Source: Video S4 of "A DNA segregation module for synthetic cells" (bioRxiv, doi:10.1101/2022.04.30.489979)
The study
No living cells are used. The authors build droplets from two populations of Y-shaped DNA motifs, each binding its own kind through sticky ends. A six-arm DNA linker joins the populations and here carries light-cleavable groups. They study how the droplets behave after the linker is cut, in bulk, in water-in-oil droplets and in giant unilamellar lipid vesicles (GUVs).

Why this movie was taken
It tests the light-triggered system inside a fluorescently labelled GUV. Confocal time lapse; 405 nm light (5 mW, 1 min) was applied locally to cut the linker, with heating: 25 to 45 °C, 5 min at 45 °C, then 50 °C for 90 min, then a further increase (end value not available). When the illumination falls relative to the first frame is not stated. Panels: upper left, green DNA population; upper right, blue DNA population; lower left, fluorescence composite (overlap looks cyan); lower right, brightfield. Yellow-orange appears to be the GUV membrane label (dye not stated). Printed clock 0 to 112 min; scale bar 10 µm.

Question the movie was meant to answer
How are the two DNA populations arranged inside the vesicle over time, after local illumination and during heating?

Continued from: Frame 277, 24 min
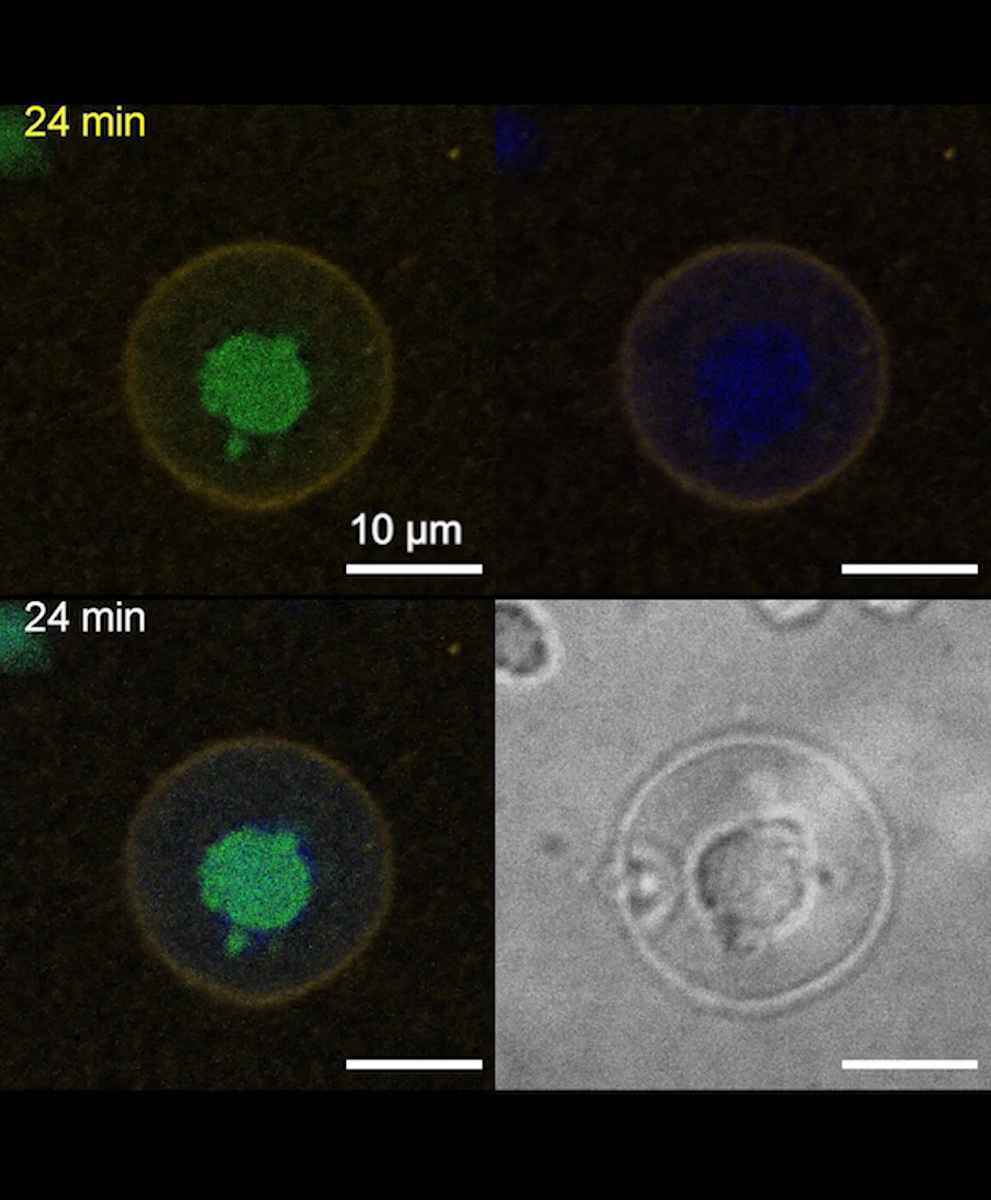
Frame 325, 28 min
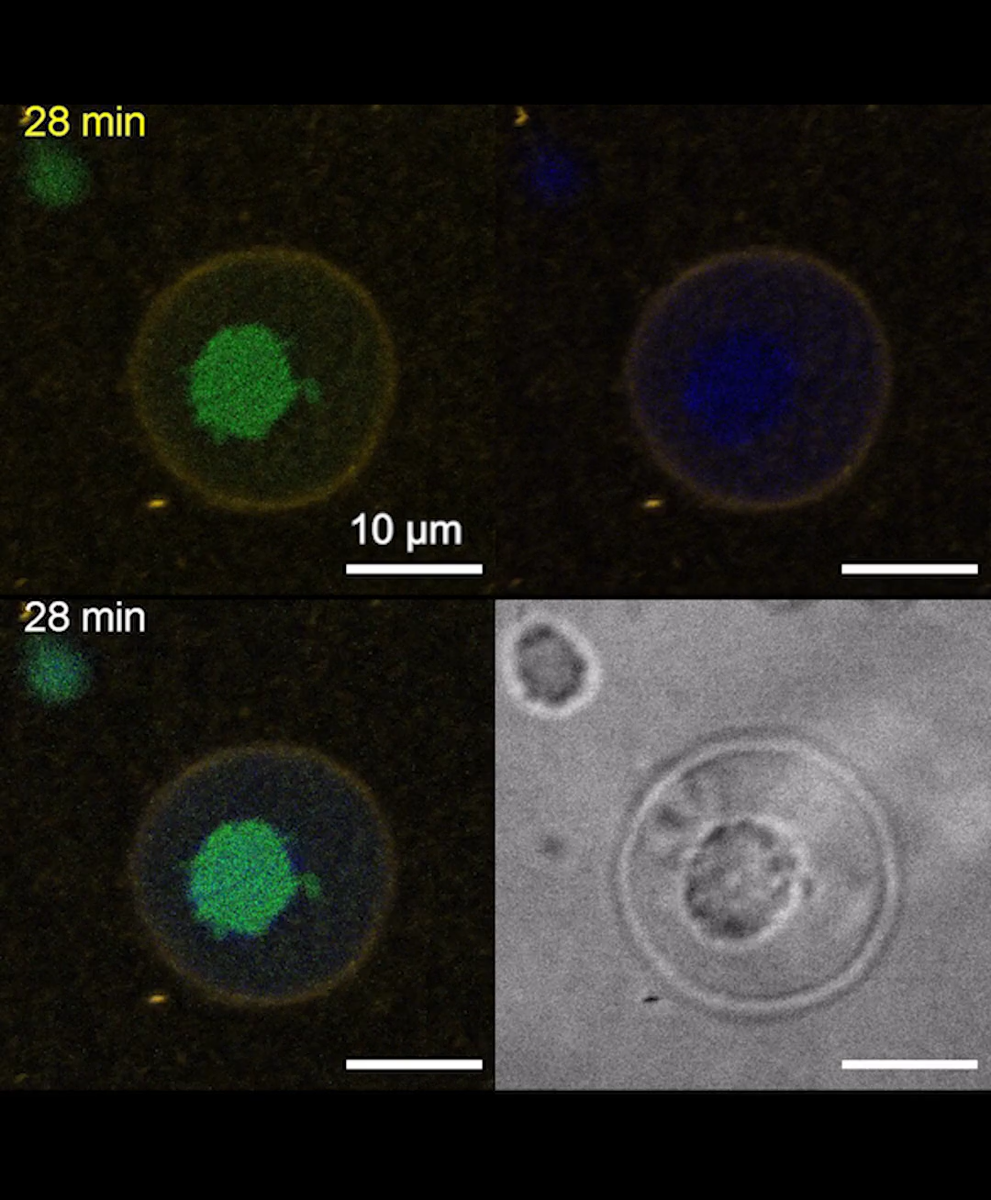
The condensate keeps its sorted but linked layout: the core, still about 8 µm wide, contains both populations, and thin pockets rich in the second cling to its edge. Core demixing has not visibly advanced, probably because residual linker or slow exchange within the crowded network holds the populations together.

The satellites are more mobile than I described. Around 25 min one first-population fragment lay well off the core, near the membrane, and small brightfield bodies then appeared farther around the periphery, probably the same fragment drifting. So at least some satellites can move apart from the core. The other satellite circled the core within second-population-rich material, consistent with adhesion, then faded from the section. A satellite now sits opposite on a narrow neck; it could be the fragment reattached or another piece turned into view.

The earlier knob is gone, leaving fusion or overlap unresolved. The small vesicle has slid along the intact membrane. A neighbouring DNA body outside still looks mixed, but it is too blurred to serve as a control.

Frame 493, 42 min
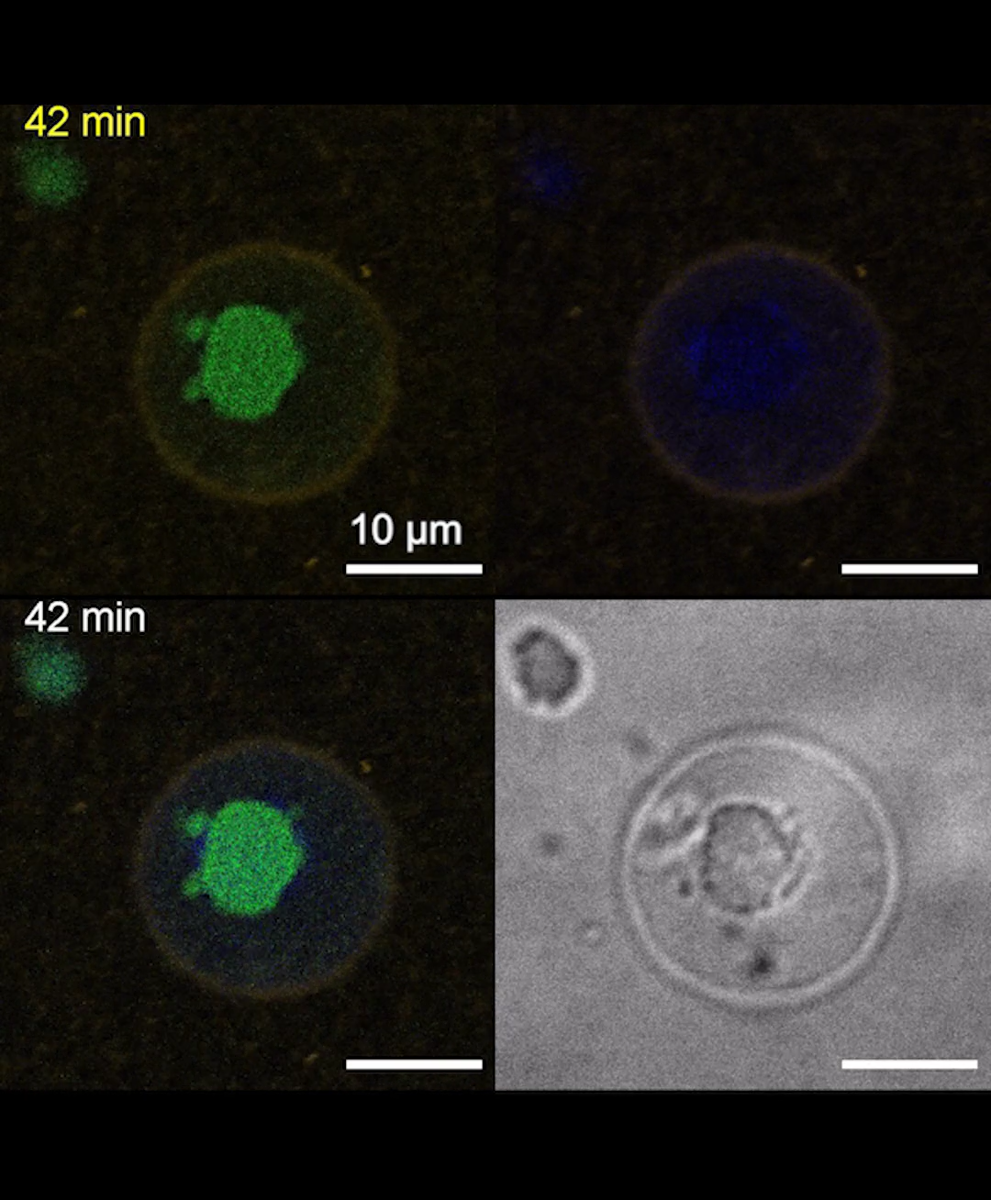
The core still holds both populations, and its apparent loss of the second is probably mostly bleaching. It stays about 8 µm wide and strongly labelled for the first population, while its second-population signal falls by about a sixth. The mixed DNA body outside the vesicle dims by the same fraction, so this fall alone does not show demixing. The distribution says more: the second population persists as patches along the core's edge, consistent with early sorting at the boundary. A diffuse second-population haze fills the vesicle above the outside level. It was already building in the first minutes, and I had overlooked it. The membrane probably holds that dissolved DNA in.

First-population satellites remain distinct. One swings from one flank to the other between 28 and 30 min and holds there to about 36; few are in section at 37, and now two sit on one flank with second-population-rich material between them and the core. Their return supports rotation through the optical section rather than fusion, and persistent adhesion.

A bright membrane-label patch appeared on the rim by 30 min and was gone by 35, probably a lipid aggregate; the vesicle stayed intact.

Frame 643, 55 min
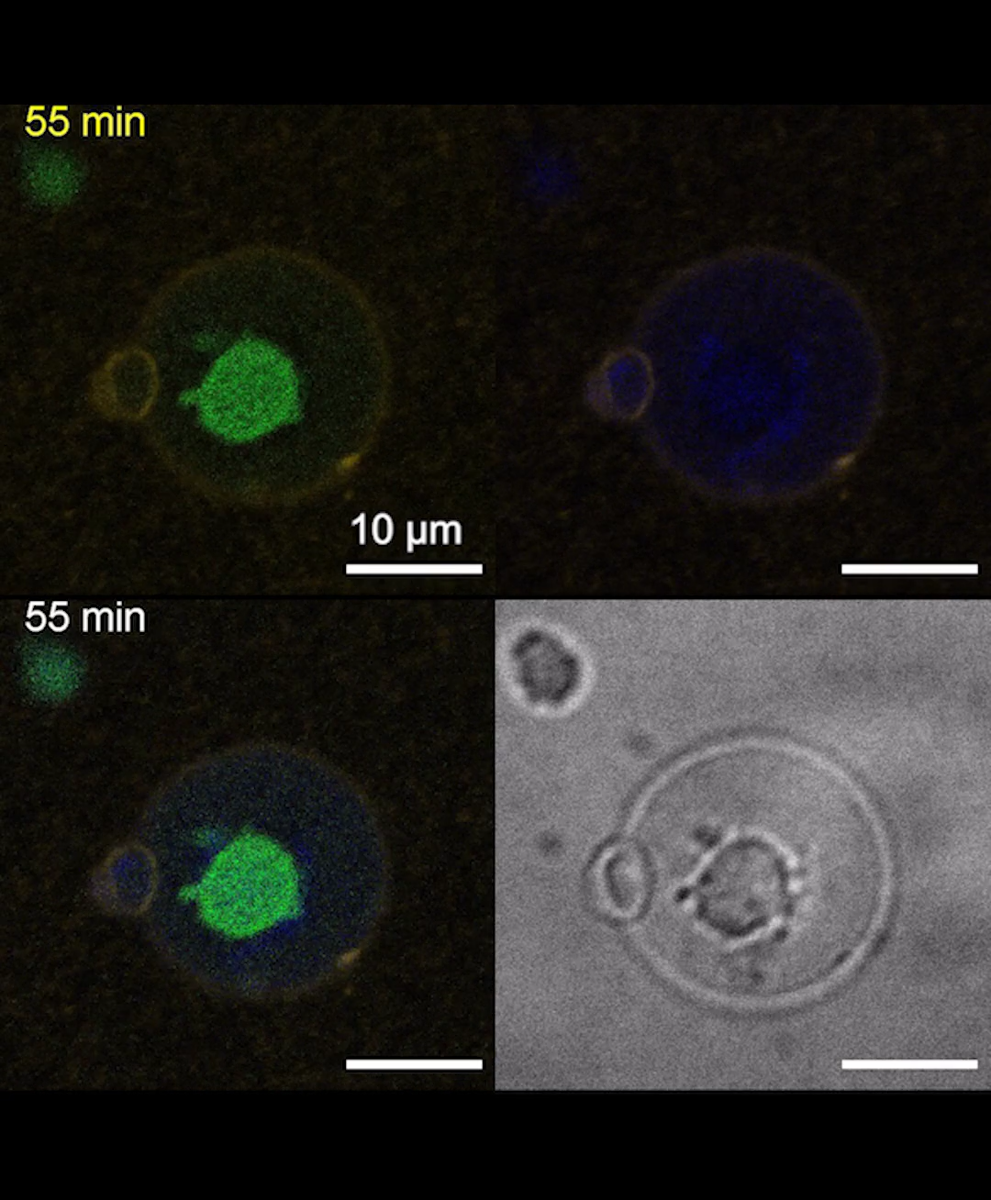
The core begins to demix from its surface inward. Its outermost micrometre, still bright for the first population, has lost most of its second-population excess over the lumen, while deeper DNA keeps it. Inside the core, spots rich in one population are starting to be slightly poor in the other. Motifs near the surface can probably escape once bridging weakens, whereas those inside must rearrange within the crowded network. Total dimming cannot show this, because the mixed body outside fades at about the same rate. The core remains roughly 8 µm wide and drifts about 2 µm. Outside it, the second population forms a broken arc along one flank and a loose patch beyond.

First-population satellites keep changing position around the core without clear fusion, consistent with rotation and weak adhesion. The second-population haze persists inside the intact vesicle, probably motifs dissolved by warming, and a fainter first-population haze is now detectable too.

Around 46 to 52 min the small vesicle showed first- and second-population spots side by side, so its contents probably demix too; sectioning therefore may not explain all its earlier apparent changes. It now shows mainly second-population signal.

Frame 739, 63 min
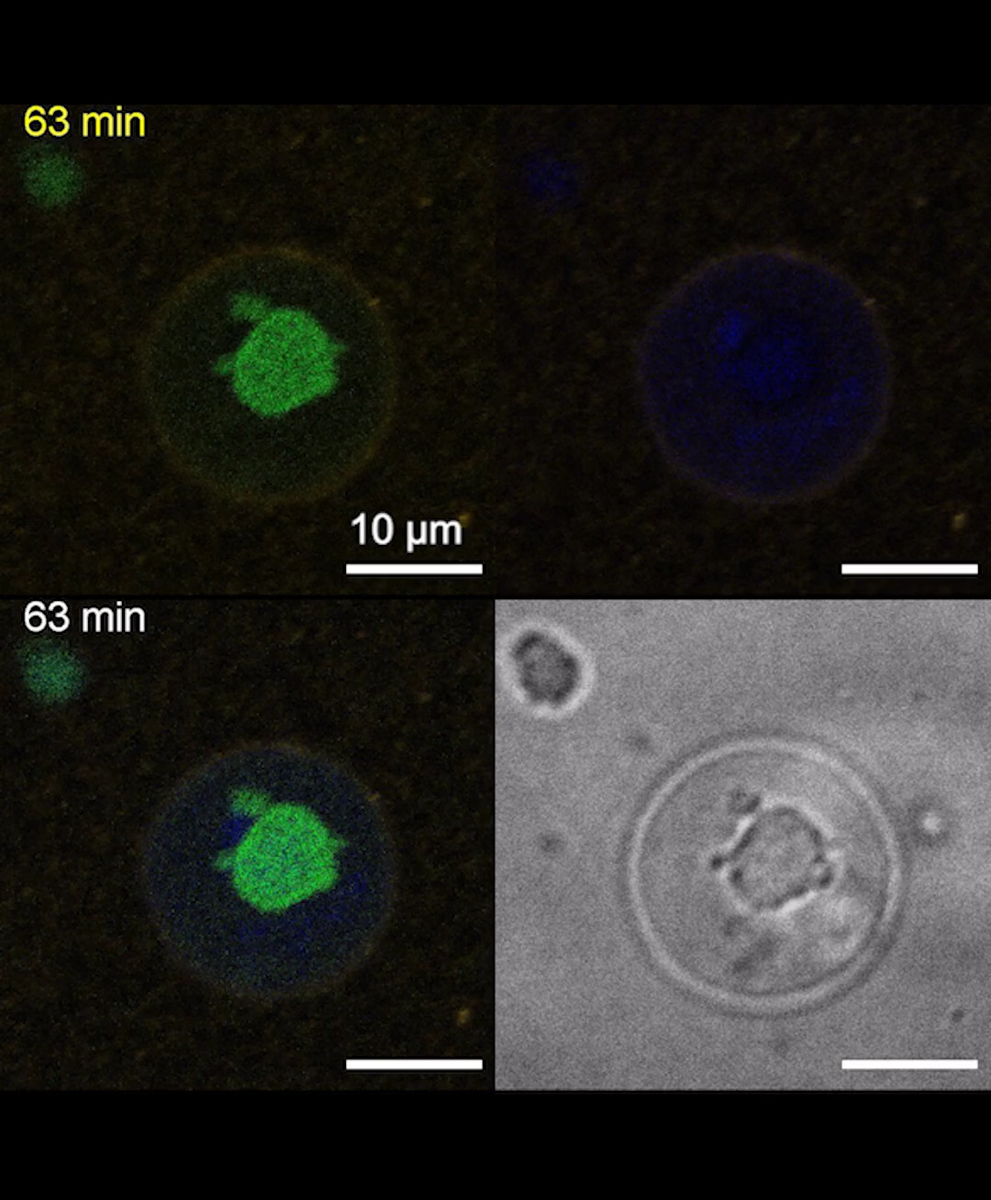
The second population is loosening its hold on one flank of the condensate while still bridging core and satellites on the other. By 60 to 63 min a diffuse, patchy cloud of it lies away from the core, toward the membrane, with a dimmer gap between them, whereas a compact patch remains wedged between the core and the largest satellite. Warmed, weakly paired second-population motifs probably swell or spread into the lumen where little bridging holds them. By 63 min the small vesicle overlaps the cloud and might add signal, but the cloud appeared when that vesicle lay elsewhere.

The first-population core stays about 8 µm wide and drifts roughly 3 µm. Its surface layer has now lost its excess of the second population, falling to about the luminal level over most of the edge, while the interior still holds it. Demixing is therefore advancing slowly from outside in, and the interior DNA is probably trapped behind a purer first-population rind. Satellites thin out around 59 min and then return in a similar arrangement, which supports rotation with adhesion and argues against fusion.

The small vesicle leaves the confocal section and slides above or below the intact large vesicle, showing that it remains mobile.

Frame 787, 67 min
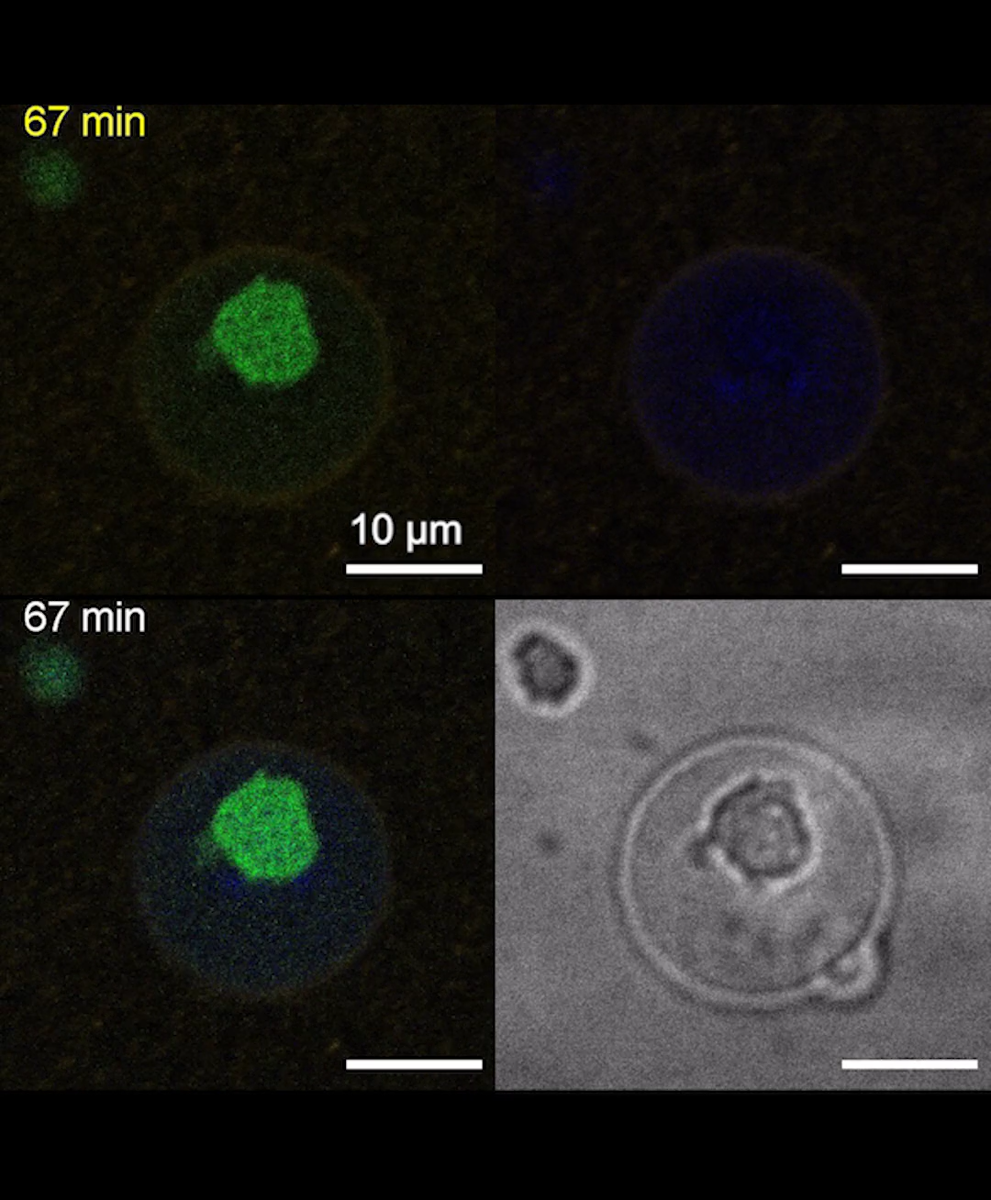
The condensate keeps its sorted layout and mainly tumbles within the lumen. Its first-population core, still about 8 µm wide, moves roughly 2.5 µm toward the membrane. The largest satellite first rocks to the core's far side, then swings back along its flank and fades to a trace by 67 min. A small brightfield body remains on that flank, so the satellite has probably turned partly out of the section rather than fused. The core's new pointed edge could be another fragment coming into view.

The second-population cloud stays visible from 64 to 66 min, after the small vesicle has slid to the outer rim, so that vesicle was not its source. By 67 min only two faint patches hug the core. Brightfield still shows blurred material in the lumen beyond them, which suggests that the loose second-population network has left focus, though further dissolution is possible. The core retains some second-population signal, so demixing remains incomplete inside the intact membrane.

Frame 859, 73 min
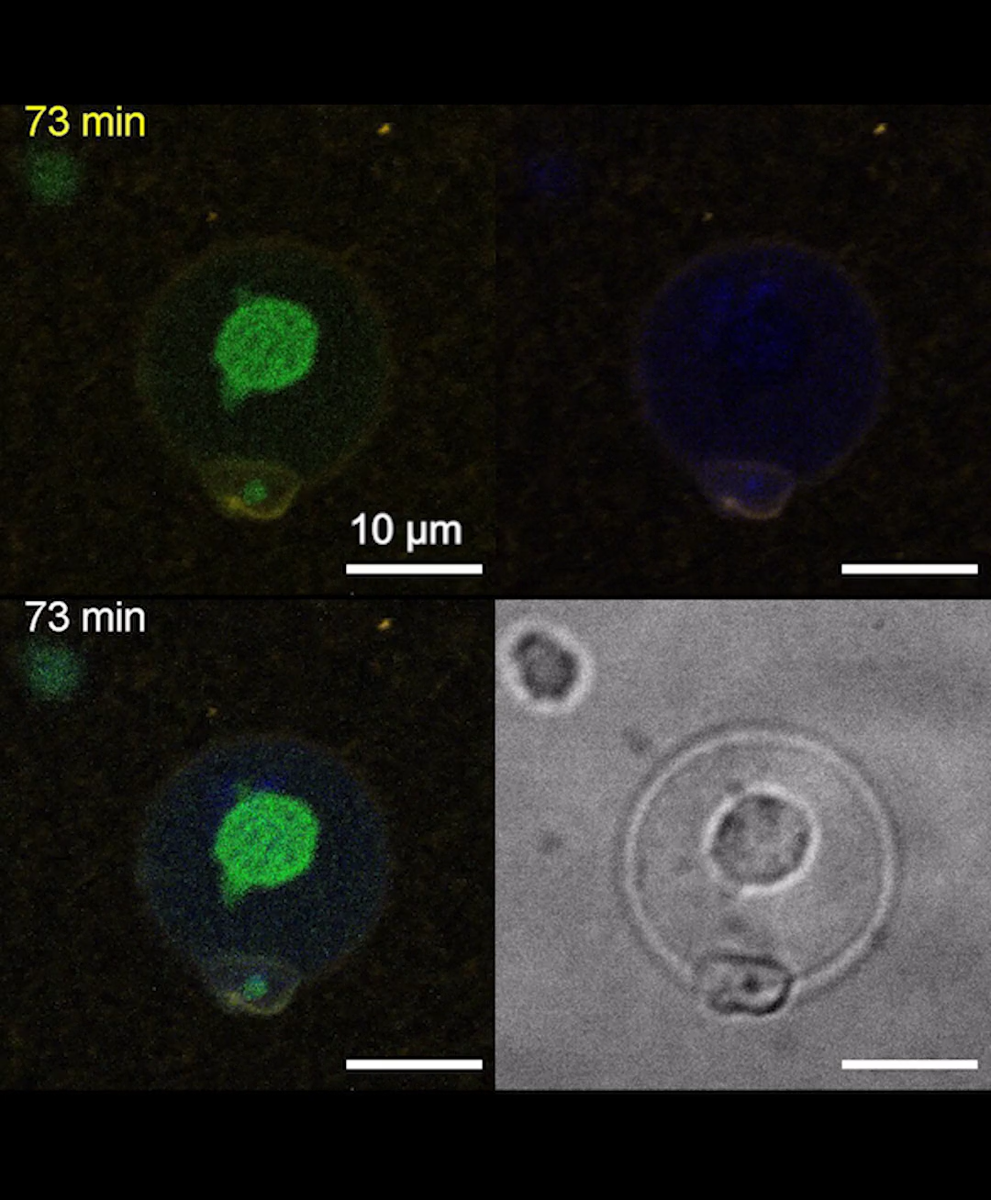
The condensate keeps its sorted layout and rolls as a loosely linked assembly. The second-population cloud returns within half a minute of fading at 67 min, so it had mainly left focus rather than dissolved. Its patches then pass along the flank opposite the largest satellite to the core's far side, while first-population knobs shift in broadly the same rotational sense. Their shared turning suggests that weak adhesion, perhaps through residual linker, still couples them. The satellite faint at 67 min, or another like it, stands out again just as quickly, supporting rotation through the section. The projection now tapering from the core could be a merging satellite or just overlap.

The core narrows to about 7.5 µm as its first-population signal brightens, while the mixed body outside does not brighten. It is probably compacting as second-population DNA and solvent leave. Some second-population signal remains inside, behind a depleted rind, so demixing is incomplete. The intact membrane still encloses the second-population haze.

The small vesicle slides along the rim into focus, its flattened, changing outline suggesting a slack membrane. At 72 min it holds separate spots of each population, strengthening the case for sorting there too; by 73 min they overlap, probably because the contents turned or their section changed rather than remixed.

